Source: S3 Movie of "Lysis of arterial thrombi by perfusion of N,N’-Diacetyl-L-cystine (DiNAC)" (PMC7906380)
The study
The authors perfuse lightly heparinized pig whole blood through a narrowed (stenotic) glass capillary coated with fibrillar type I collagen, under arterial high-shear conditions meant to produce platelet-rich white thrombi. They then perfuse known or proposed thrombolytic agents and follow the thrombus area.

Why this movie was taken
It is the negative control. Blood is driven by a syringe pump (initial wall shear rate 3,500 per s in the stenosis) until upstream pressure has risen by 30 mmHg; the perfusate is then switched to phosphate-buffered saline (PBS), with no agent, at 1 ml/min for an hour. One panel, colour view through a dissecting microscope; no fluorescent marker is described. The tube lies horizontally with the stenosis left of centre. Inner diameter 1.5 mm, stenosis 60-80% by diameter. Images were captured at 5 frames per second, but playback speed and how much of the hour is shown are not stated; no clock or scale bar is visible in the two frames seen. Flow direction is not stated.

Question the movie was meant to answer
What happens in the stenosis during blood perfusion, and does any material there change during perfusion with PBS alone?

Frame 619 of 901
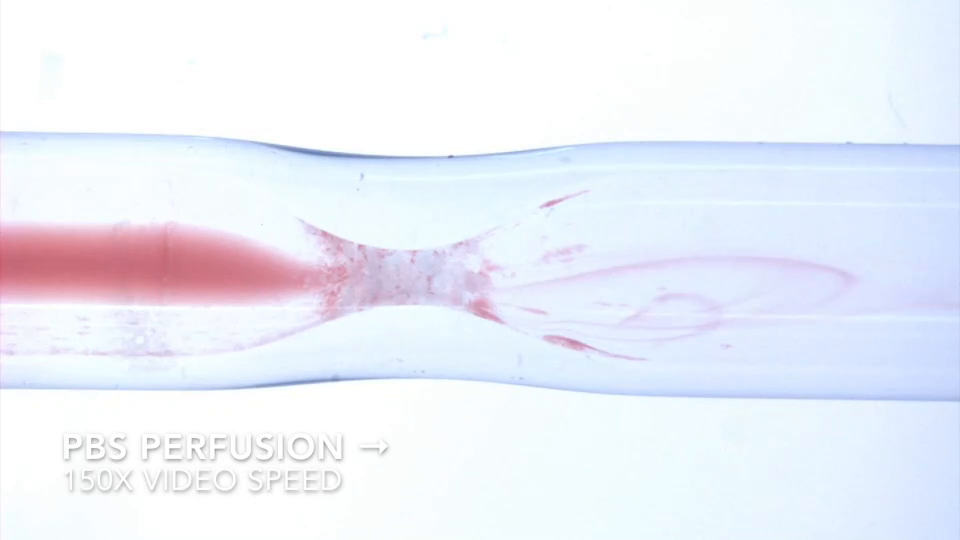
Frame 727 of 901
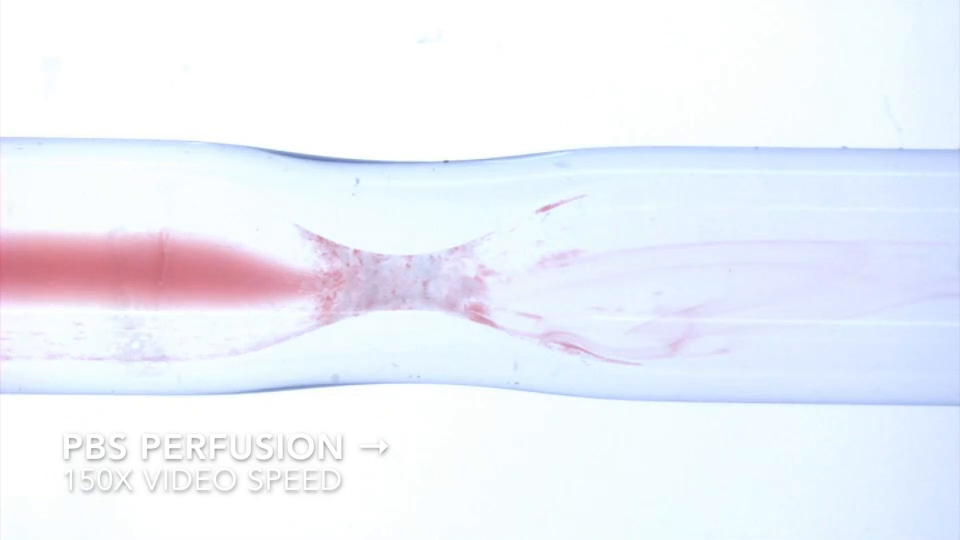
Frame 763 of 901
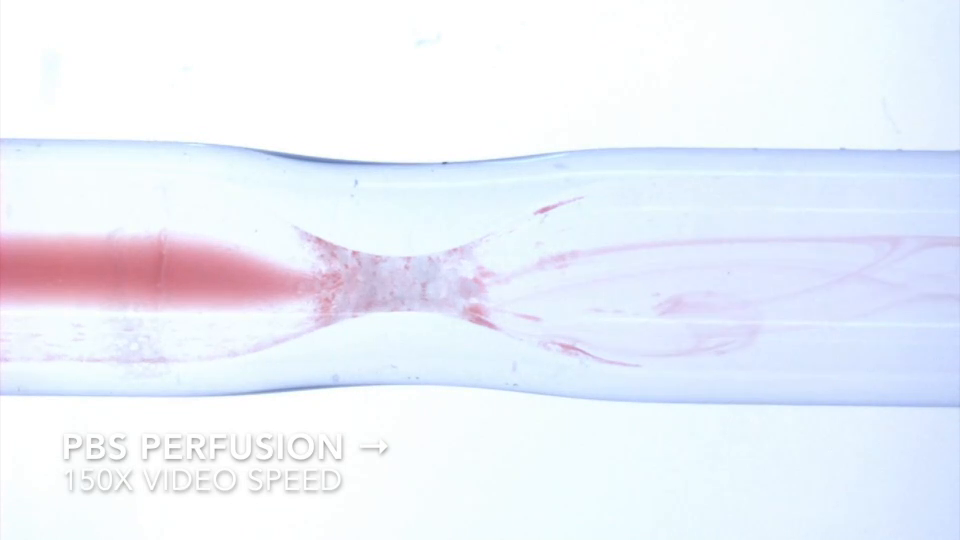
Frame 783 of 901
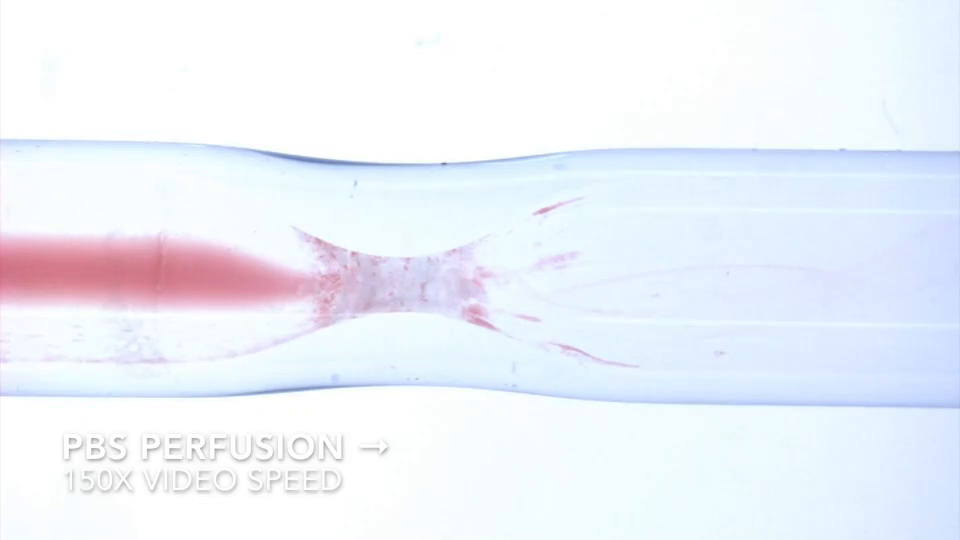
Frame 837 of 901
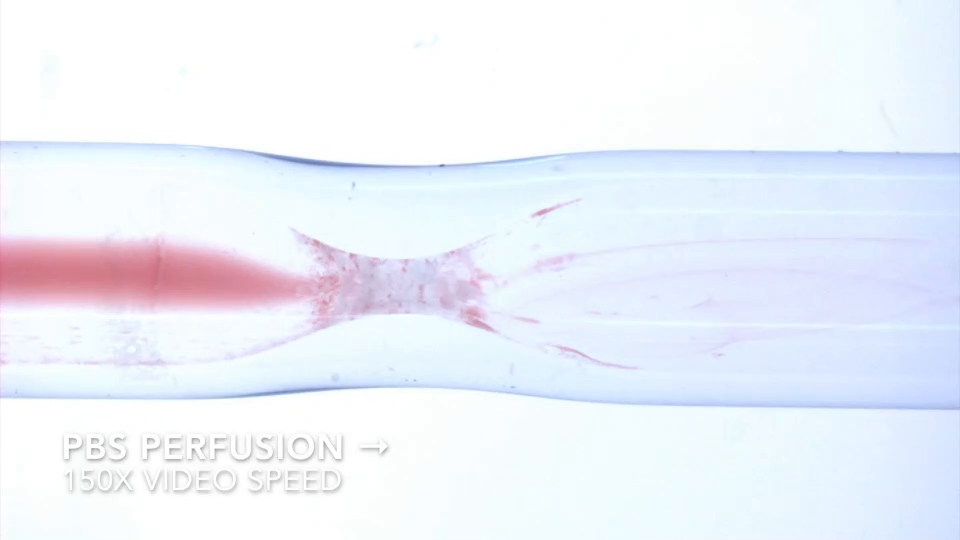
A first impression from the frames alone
The recirculation pattern shifts from mixed short loops to a mostly long upper loop while the clot outline stays constant. Seen: from frame 258 to 563 the sampled loops are mixed, with short lower hooks or loops (258, 283, 357, 386, 499), upper ones (335, 415, 425) and both together (438, 515). From about frame 618 nearly every frame with enough red cells shows a long upper arch, sometimes running out of view (669, 763). The lower crescent starts to erode at about the same time. The notes treat switching as random and the clot as unchanged. Inference: the residual channel may have slowly rearranged or opened at the outlet, redirecting or strengthening the jet and changing shear on the lower deposit. If so, the PBS control is not mechanically static even though its projected area is. Alternatives are a change in where the upstream pool feeds cells into the channel, or slow drift in pump flow.

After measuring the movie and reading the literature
Loops behind a clot hold, then switch
Under plain salt solution, red cells leaving a platelet clot trace loops that hold one shape for minutes, change, and later return to much the same shape; whether the clot's exit is rearranging or different red cells are entering cannot be told from this film.

What cannot be tested comes first. Whether the clot's residual channel rearranged needs upstream pressure, channel shape in depth and independent tracer; none exists for this movie. The one timing test available did not support it: 5 of 8 loop changes fell within 10 frames of an outlet change, against about 3.6 expected by chance.

The movie shows a platelet-rich clot in a narrowed tube rinsed with PBS for an hour. Red cells from a settled pool upstream pass the clot and draw loops beyond it. The first reader proposed a shift at about frame 618 from mixed loops to a long upper arch.

Seen: an arch held in 48 of 55 frames from 635 to 760. It had held before, in 23 of 26 frames at 436-488 and 10 of 12 at 506-530, and was rare between (5 of 28 at 571-634) and after (3 of 33 at 761-829). So loops recur; they do not shift once. A single step loses significance with the longest blocks (p = 0.25). The end of the arch coincides with less red-cell signal overall, so it may partly be tracer loss. From 455 to 700 the arch moved about 15 px outward, but arches near 299-338 were already that far out.

The lower deposit almost vanished while the upper kept about 70%. That loss was under way before the arch was sustained (0.79 at 611, 0.65 at 631), so the order does not favour the arch as its trigger.

For outlet rearrangement: the outlet changed at 619 while inlet and body were quiet, and was still during the late arch. Against: the largest outlet change came after the arch ended, and the patch is seen through the same red cells. For changed red-cell entry: the pool thins steadily. Against it: its sideways position near the throat barely moves. I put these at 0.4 and 0.38, so the cause cannot be told.

Loop states lasting minutes also appear in 2 of 5 other movies (tPA, abciximab); 3 were not scorable. The late upper arch repeats in neither.

The paper reports a 9 +/- 12% area loss with PBS, simulates jet and recirculation for DiNAC fragments, and shows the thinner lower deposit in Fig 1C without comment. Figs 2-5, some with PBS area curves, were not opened before the call limit. Dependence of recirculation on eccentricity is known (PMC4090132). What is left is a modest, single-movie example of recurring loop states behind a clot under buffer.

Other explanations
1. Red-cell entry changes while the flow does not (0.38). For: streaks mark only streamlines that receive cells; the settled pool thins throughout (signal at x=300 from 12.0 to 1.6) and total streak signal falls when the arch ends. Against: the pool's lateral centre at x=300 moves about 2 px at most after 299 (2.9 to 4.5 px) with no step at 618 or 760, while loops switch back and forth. Entry depth is invisible.

2. Pump, tubing or tube movement (0.1). For: the tube drifts about 24 px vertically and 19 px sideways. Against: drift is smooth, with no jump above 0.6 px after 501. Pump pressure was not available.

3. Spontaneous switching between jet states in an unchanged channel (0.1). For: shapes recur; outlet timing is no better than chance. Against: minutes-long dwell. Untested.

4. Artefact of sampling, title darkening or drift (under 0.02 for the epochs): all usable kept frames were scored after registration. Sparse stills do explain why the earlier arch epoch was undercounted.

The late loop eroding the lower crescent: cannot tell. For: the hook lies on it in 625-655. Against: loss began earlier, and bursts over it at 427 and 511 removed little (1.03 at 425, 0.99 at 435; 0.93 at 511, 0.92 at 519).

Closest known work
Nearest opened paper outside the source: PMC4090132 (passages). Carotid models in which the jet follows a different path in eccentric than in concentric stenoses and makes unequal recirculation zones. Same geometry-to-loop link; differs in rigid models, pulsatile flow, no clot, no slow switching.

PMC7906380 (source, opened): same movie, and simulated jet with recirculation; differs in no description of change over time under PBS.

PMC6863762 (opened, passages): review of occlusive thrombosis in stenoses; no loop switching in the passages read.

PMC12581891 (not opened, abstract opening only): vortical flow beyond a stenosis and thrombus size; about growth, not a clot under buffer.

PMC3502277 (not opened, abstract opening only): thrombus growth and fragmentation followed in real time; no loop reading stated.

Left as new: minutes-long, recurring loop states behind a clot under buffer, in one PBS movie. Five searches showed no such report, but they were few and limited to open papers.

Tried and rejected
Single change point at 618: best step is 635 and fails with 30-frame blocks. Outlet peaks matching loop boundaries: 5 of 8 within 10 frames, about 3.6 expected by chance, so not used as evidence (arithmetic on). Topmost-peak height alone as a loop score: too noisy before 430. Redness-based throat comparison: replaced by registered green-channel texture, since redness is dominated by passing cells; green also contains red-cell signal. Crescent area by threshold: spikes when cells pass, so a fixed mask with local medians was used. Sideways shift of the upstream pool: about 2 px at most near the throat, no step. Cross-movie kymographs are qualitative; the fixed crop cut off the top of the tPA lumen. The first analysis run failed for memory.

